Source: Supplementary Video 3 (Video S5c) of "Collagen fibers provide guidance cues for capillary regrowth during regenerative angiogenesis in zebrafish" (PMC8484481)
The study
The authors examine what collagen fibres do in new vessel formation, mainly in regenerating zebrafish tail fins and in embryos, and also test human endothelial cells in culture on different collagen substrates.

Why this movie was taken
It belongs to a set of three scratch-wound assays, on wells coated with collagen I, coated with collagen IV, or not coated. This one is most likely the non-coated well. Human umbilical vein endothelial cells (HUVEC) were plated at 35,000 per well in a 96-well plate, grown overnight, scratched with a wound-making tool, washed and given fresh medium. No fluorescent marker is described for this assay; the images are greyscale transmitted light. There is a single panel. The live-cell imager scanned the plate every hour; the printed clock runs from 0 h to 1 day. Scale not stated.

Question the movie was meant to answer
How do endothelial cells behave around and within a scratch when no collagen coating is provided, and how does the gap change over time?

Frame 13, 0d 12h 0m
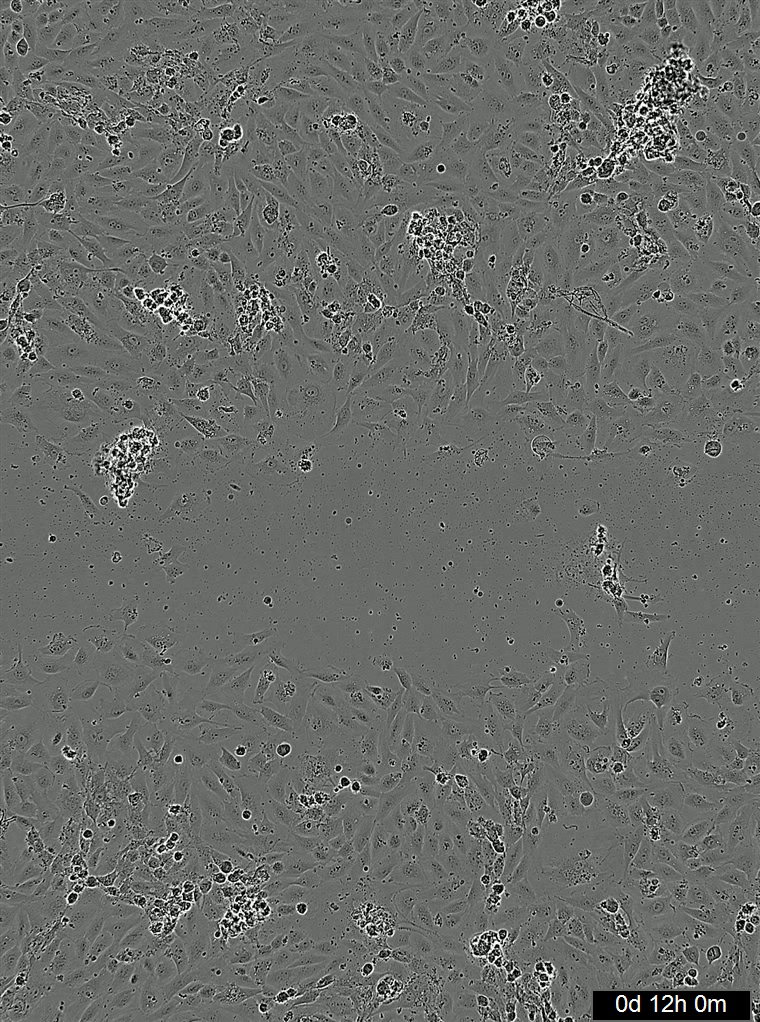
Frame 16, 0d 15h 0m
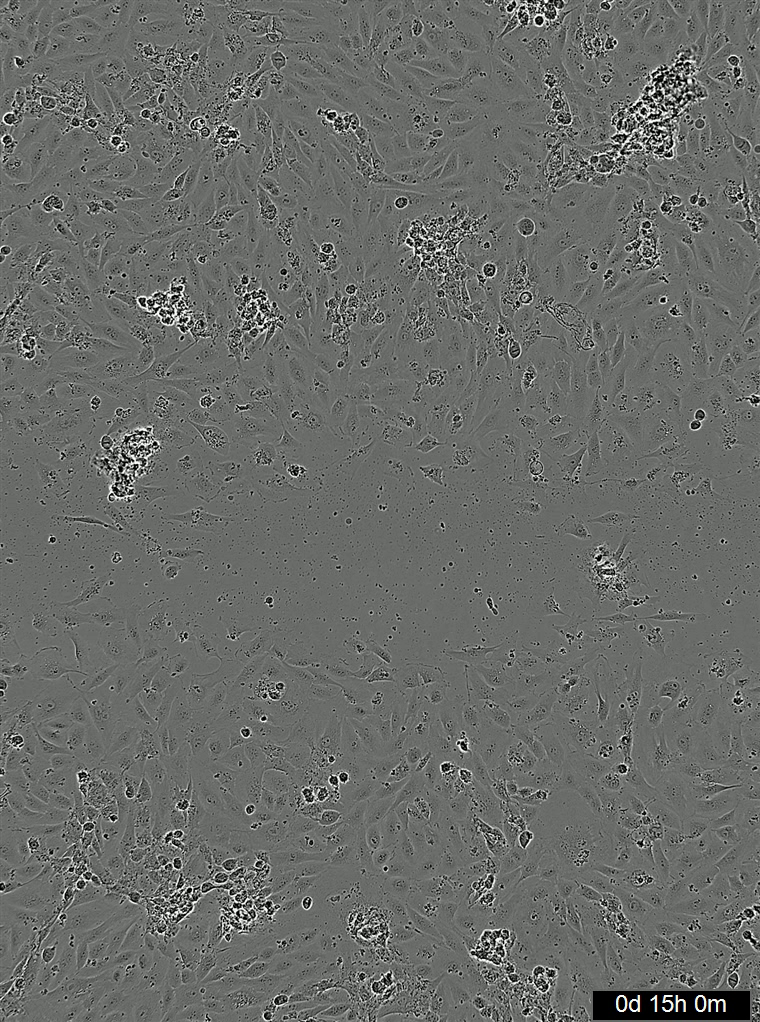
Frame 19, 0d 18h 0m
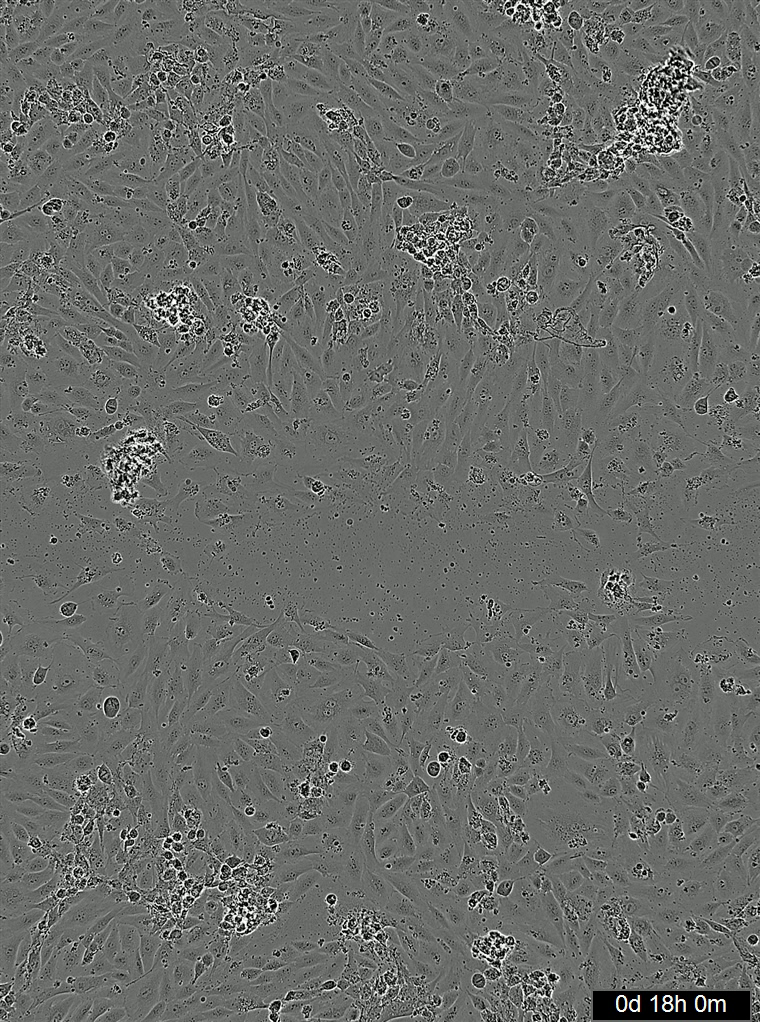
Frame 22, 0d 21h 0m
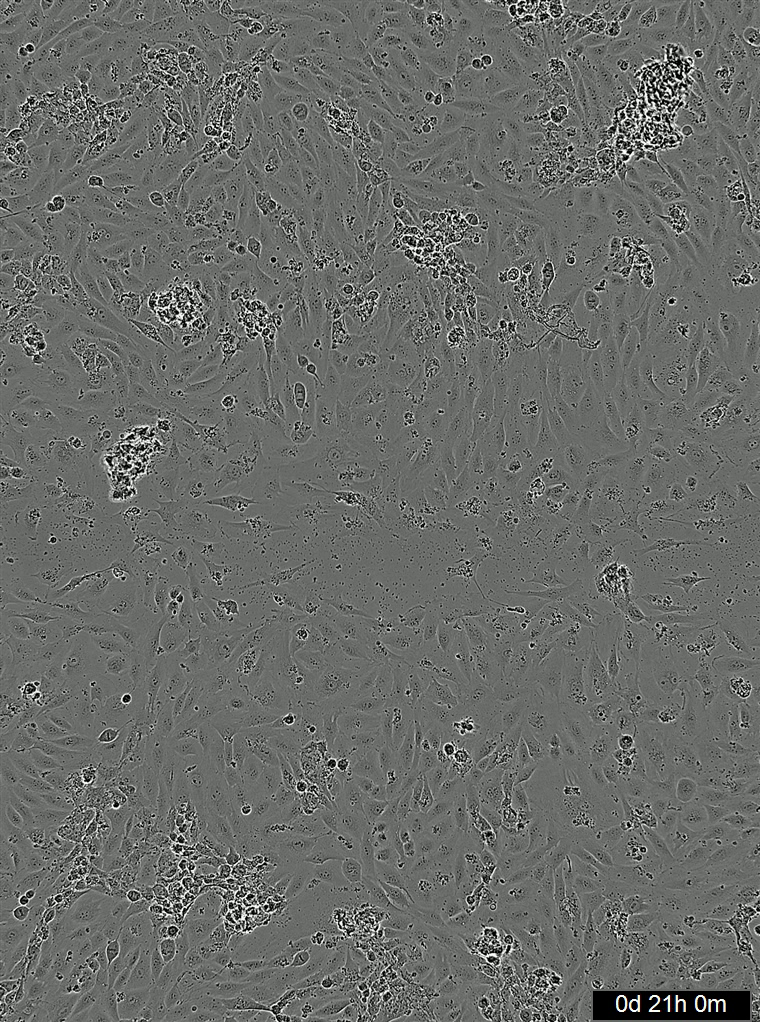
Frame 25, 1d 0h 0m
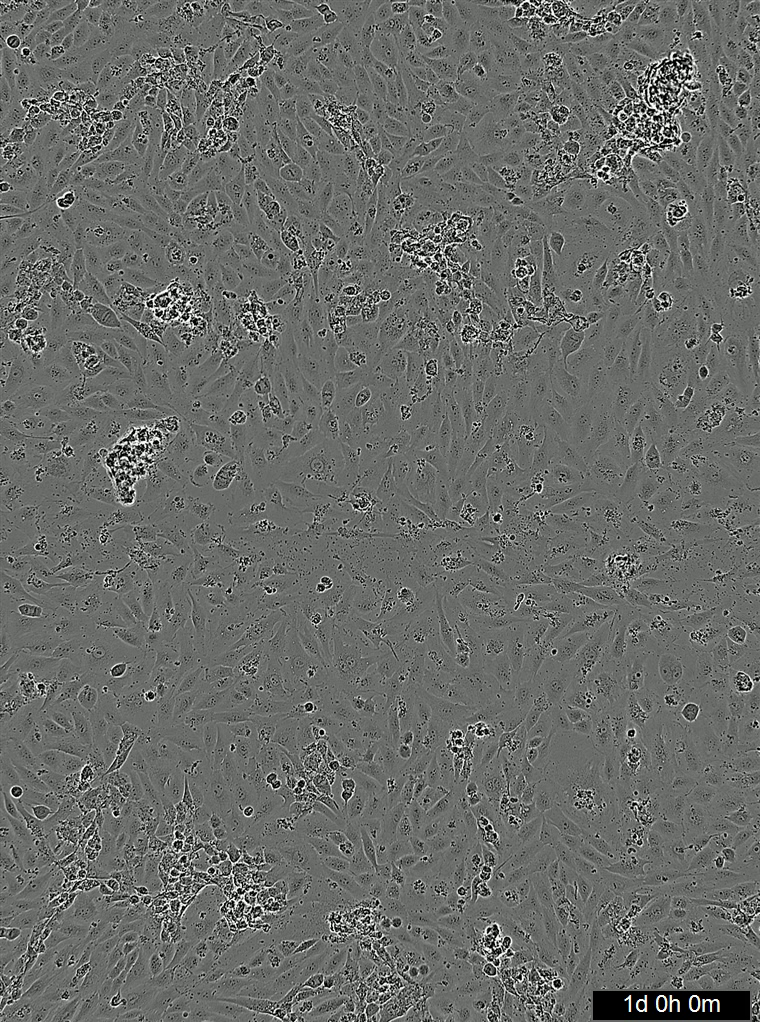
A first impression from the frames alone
Followers point into the wound while leaders lie along it, and the streams form where fixed clumps stand. Seen: from about 13 h, spindle cells behind the upper margin lie side by side pointing into the gap, most clearly below and between the clumps. Several outermost cells are stretched parallel to the wound. Cells farther along the upper bank and most of the lower bank lack this order. Established: in many endothelial sheets leaders polarise first and pull followers through VE-cadherin junctions. Inference: order here need not come from leaders. Stationary clumps may act like posts that channel the sheet, or crowding behind them may push cells forward. An order that starts behind the edge and next to obstacles is not explained by the background.

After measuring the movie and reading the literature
Cells behind wound edge point into gap
In a healing scratch, patches of vessel-lining cells a few rows back turn to point into the gap, but this happens even more strongly in a well with almost no large cell clumps, so clumps are not needed for it.

Two tests came out against parts of the finding, including my own first reading. Cells behind the margin do point more into the wound than the outermost band in 54 of 60 bands across three wells, but 45 of 60 already did so in the opening frames. Much of that contrast may be the outline of the sheet. Orientation of individual rim cells could not be measured. So 'leaders lie along the wound' remains an impression from a few cells.

What is really there is a growing field of inward-pointing spindle cells on the right of the upper bank, from about 14 h to a maximum near 21 h. It is one patch in one well. The left of the same bank lies along the wound, and the two banks do not differ on average.

The proposed cause, channelling by stationary clumps, is not supported. The clumps do stay put. In this well, order does not rise near them; with a strict mask the upper-bank cells within 80 px of a clump lie along the wound (-0.18) and those farther away point in (+0.19). The distance test detects implanted effects of moderate size but would miss weak ones. The probable collagen I well has 0.1 large clumps per frame against 6.2 here, yet 19 of 20 bands point inward, more strongly than here. That meets the reader's own refutation condition. A looser mask did not separate the two wells, because it also catches dense granular cells. The probable collagen IV well has no large clumps and little order, so absence of clumps does not produce order either.

In each well movement starts at the free edge and spreads back. In collagen I the order follows the same course, first near the edge and later deeper. Bands with a steeper front-to-rear speed difference are more ordered overall and in main, but not clearly inside either collagen well. My inference is edge-led motion with cells elongating along it. The mechanism is untested: pull, push and growth cannot be told apart without force or junction data, and collagen IV shows that motion alone is not enough.

The source paper reports closure and clusters; its Fig. 8, Video S5 legend and Fig. S6 show no orientation. A poorly aligned fast front with aligned cells behind it is described in an epicardial sheet preprint, and alignment of endothelial followers over about 250 um is published. The remaining novelty is a possible substrate difference based on one well each.

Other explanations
1. Fixed clumps channel the sheet (about 5% as main cause). For: clumps are stationary (upper right 0.6 px, middle 2.4 px net over frames 14-24); the strongest patch lies below the middle clump. Against: distance, behind-clump and near/far tests in main; stronger order without large clumps. A weak effect, or one at the middle clump only, is not excluded.
2. Crowding or growth pushes from behind (about 15%). For: the dense collagen I sheet is the most ordered; a preprint explains the same pattern by growth. Against: motion starts and is fastest at the edge. Stress was not measured.
3. Rim signal from the sheet outline or tool marks rather than cell orientation (about 60% for a large contribution). For: the difference exists in the first frames (45/60 bands); empty gaps of the collagen wells read -0.06 to -0.16. Against: main's empty gap reads 0.01 to 0.06, and the main upper difference grows.
4. Image artefact for the follower order (under 5%). Shifts are under 2 px, order is local and grows, and the cells are visible.

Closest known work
PMC13404738 (opened; 2026 preprint, epicardial MEC1 sheets) is nearest in pattern: layers 1-2 are fast without strong radial alignment, layers 3-6 elongated and aligned inward, deeper layers unaligned; in straight gaps cells turn perpendicular to the boundary, particularly about 350 um behind the front. Differs: epithelial-type cells, actin stain, attributed to growth.
PMC4776176 (opened): endothelial followers align with leaders (under 10 degrees nearby, random by about 250 um), speed highest at the edge. Differs: leaders there share the followers' direction.
PMC6110746 (abstract only): followers' mechanics select epithelial leaders. PMC9120158 (abstract only): endothelial streams made by grooves.
Searches on obstacles or aggregates channelling a sheet gave no direct match. Left as new: at most the substrate difference, with one well each.

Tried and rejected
Rim-cell segmentation: poor capture. First clump mask: not specific to clumps, replaced by a strict one. Front/follower difference as proof of a leader-follower pattern: dropped as such, since it is present early. Front detection fails once the gap closes, so main frame 25 and other1 frames 17-19 were not used. Frame 26 repeats frame 25. Leader-first against follower-first polarity cannot be tested without markers at hourly sampling.

